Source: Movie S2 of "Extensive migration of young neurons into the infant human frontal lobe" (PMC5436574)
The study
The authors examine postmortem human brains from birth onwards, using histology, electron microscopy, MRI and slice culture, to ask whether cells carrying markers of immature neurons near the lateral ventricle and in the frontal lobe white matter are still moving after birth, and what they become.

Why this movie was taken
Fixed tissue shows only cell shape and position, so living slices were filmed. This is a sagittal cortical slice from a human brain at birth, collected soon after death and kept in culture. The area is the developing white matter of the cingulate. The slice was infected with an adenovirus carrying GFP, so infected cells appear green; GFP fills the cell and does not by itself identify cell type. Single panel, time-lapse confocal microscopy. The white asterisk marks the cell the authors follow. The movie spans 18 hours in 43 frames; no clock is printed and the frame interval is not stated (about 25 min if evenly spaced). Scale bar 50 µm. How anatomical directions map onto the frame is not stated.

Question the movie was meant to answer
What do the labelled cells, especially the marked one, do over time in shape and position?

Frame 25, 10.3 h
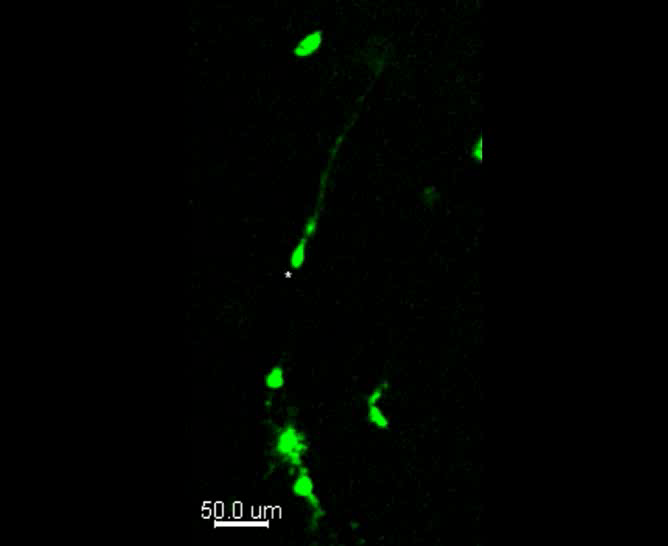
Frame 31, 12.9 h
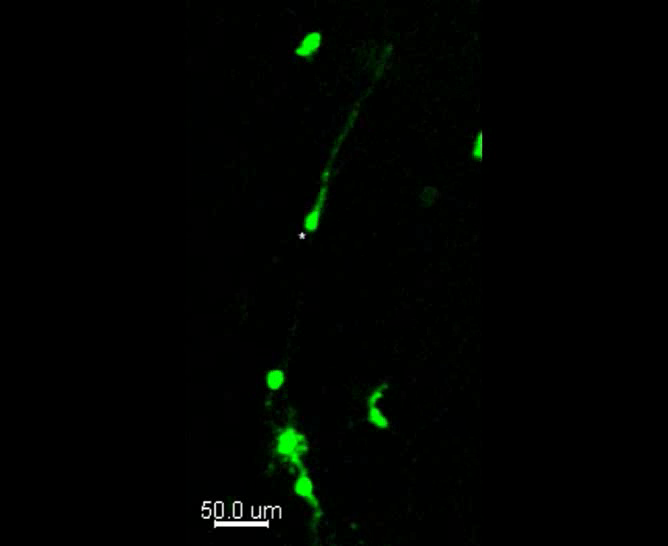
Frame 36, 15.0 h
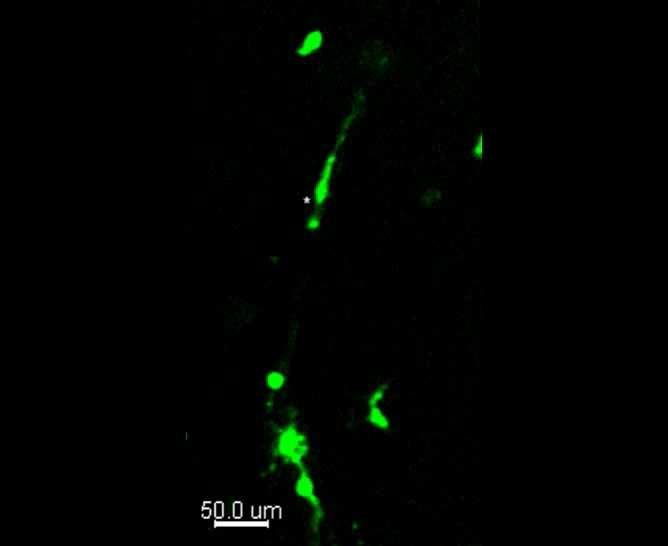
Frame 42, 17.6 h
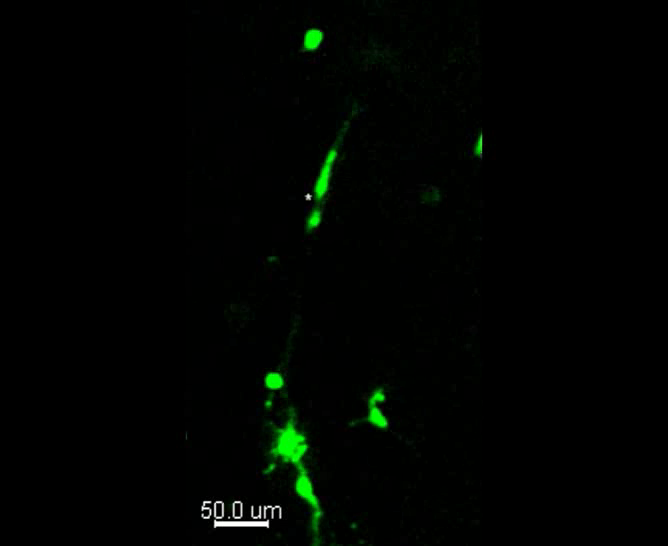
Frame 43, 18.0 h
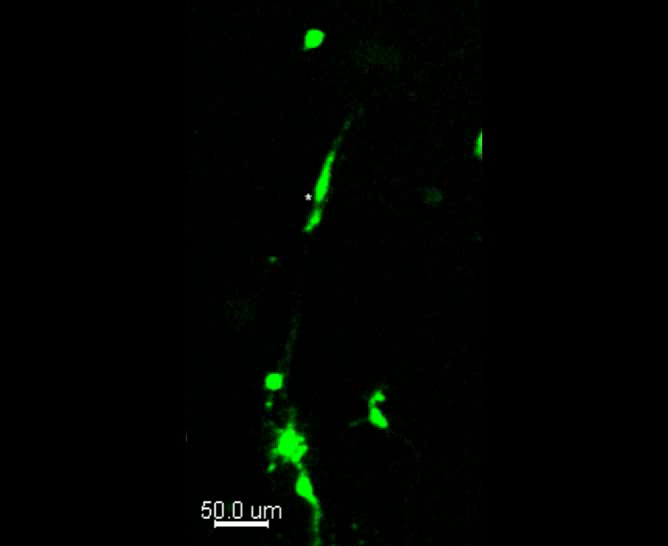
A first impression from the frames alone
A faint fibre emerges along the path already travelled and may belong to the bushy cell: a possible migration track. Seen: from about 10.3 h, and clearly from 13.3 h, a faint strip runs along the marked cell's earlier route for roughly 50-60 µm. It passes along one side of the neighbour rather than clearly leaving its centre. In late close-ups, faint signal also lies between the neighbour's flank and the top of the bushy cell, roughly in line with the strip. The strip becomes visible as the bushy cell brightens. Inference: the strip may be a long process of the bushy, glia-like cell, revealed as GFP accumulates, and the marked neuron may have moved along it. Known: young neurons can migrate along glial fibres. The notes considered only the neighbour or a trailing fibre of the marked cell as owner. Those remain possible, and the link to the bushy cell is very dim.

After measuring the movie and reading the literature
Faint fibre brightens near a neuron's earlier route
In one film, after a young human neuron moved on, a dim thread slowly brightened close to the route it had taken; the thread is real, but it forks toward two nearby cells, and the film cannot show whose it is or whether the neuron used it as a track.

What cannot be tested comes first: the movie gives no depth, no cell-type marker and no owner in 3D, so whether the neuron used this strip as a track is unknown. The timing argument offered for the bushy cell was tested and failed.

In one film of newborn human cingulate white matter, a young neuron leaps past a stationary labelled neighbour and moves up the frame. A faint strip then brightens near its old route. The strip is real: it rises from 1.4-2.0 just after the neuron leaves to 13.6 at 18 h, while bands beside it stay near 1.0 and a dim reference object is flat. It also appears, unlabelled, in Fig. 3C. Its clear part covers mainly the stretch crossed in one interval and, near the neighbour, lies 4-8 µm right of the old leading process.

The lower end forks. In 13 of 13 late frames (running means), signal joins the strip to the bushy cell at 3 or more times the control path, past a flank ridge seen in 10 of 13 and a spot seen in 13 of 13. But the path to the neighbour is stronger in 10 of 13 and equal in 3. Before frame 27 the bushy path barely exceeds the control. Strip and bushy cell correlate at 0.96, yet at 0.05 after detrending, so the shared rise says nothing about ownership.

Five segments of the strip reach half-maximum together at frame 32. That suits GFP filling an existing process, but a refocus is possible, since stacks were repositioned every 6-8 h; two upper segments come later, leaving some growth possible. A leftover tail of the marked cell is unlikely late (path 1.0), though a line at 5:00-6:40 in Fig. 3C may be its tail.

I put the bushy cell as owner of at least the flank limb at 42% and the neighbour alone at 40%: close to undecided.

Other movies do not repeat it (0 of 2). Movie 3 has a diffuse cell's fibre that precedes the marked cell's process, but the neuron ends about 14 px away and bends off. Movie 4 shows nothing behind its cell.

The paper's text does not discuss the strip. The nearest known work filmed interneurons contacting identified radial glia in embryonic mouse; vimentin fibres beside young neurons are described in fixed infant brain, and a later Arc study did not observe glial ensheathing of individually migrating dorsal cells. What is left as new is one unproven live candidate in human tissue.

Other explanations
1. Neighbour's own process alone (about 40%). For: strongest limb enters it; later rise of the top segments (frames 34, 38) could be growth. Against: leaves the flank ridge and spot unexplained; the neighbour was already saturated with steady area, so an old process should have shown early; no tip advance over y330-354.
2. Vessel, axon, unseen cell or refocusing (about 10%). For: z-stacks repositioned every 6-8 h, and frame 32 is near a possible second repositioning (inference; its time is not given). Against: brightening starts before and continues after frame 32, and a dim reference object stays flat.
3. Trailing process of the marked cell (about 8%). For: Fig. 3C seems to show a faint line below the soma at 5:00-6:40. Against: brightens as the cell leaves, brightest at its lower end, path to the marked soma 1.0. The earliest trace could still be the tail.
4. Compression or halo artefact of the strip itself (below 2%). Against: same line in many frames and in Fig. 3C. The flank limb is less secure, since halo may contribute.

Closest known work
NEAREST: PMC1950908 (opened, passages): live two-colour imaging of interneurons and identified radial glia in embryonic mouse cortex; interneurons turn toward, pass, turn back from or attach to glia. Same kind of interaction; differs in species, age and identified glia. Left as new, if true: one live candidate in newborn human tissue, unproven.
PMC10901738 (opened, passages): postnatal human temporal lobe; vimentin+ fibres surround DCX+ clusters and seem to guide them; individual DCX+ neurons shown with vimentin+ processes. Fixed tissue.
PMC12321571 (opened, passages): piglet and human Arc; glial ensheathing of ventral clusters NOT observed with individually migrating dorsal cells. Counts against assuming a glial track.
PMC13163217 (opened, passages): neonatal microminipig neuroblasts with radial glial fibres and vessels, electron microscopy.
PMC8589654 (opened, abstract passage): adult mouse neuroblasts near radial glia-like fibres.
PMC5436574 (opened): the source.

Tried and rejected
Intensity correlation as proof of ownership: vanishes after detrending. General gain change: flat side bands and dim object. Continuity with the marked soma: not found late. Shoulder brightness right against left of the neighbour: 21.9 against 12.0 late, but 15.4 against 18.3 in frames 7-11 and 8.5 against 10.6 in 19-22; too contaminated to use. In frames 15-26 the bushy and control paths differ little (2-3.5 against 1.5), so early continuity is not established. Tip advance: none over y330-354, possible above. Repeat in Movies 3 and 4: not found as described. Literature: 7 searches.

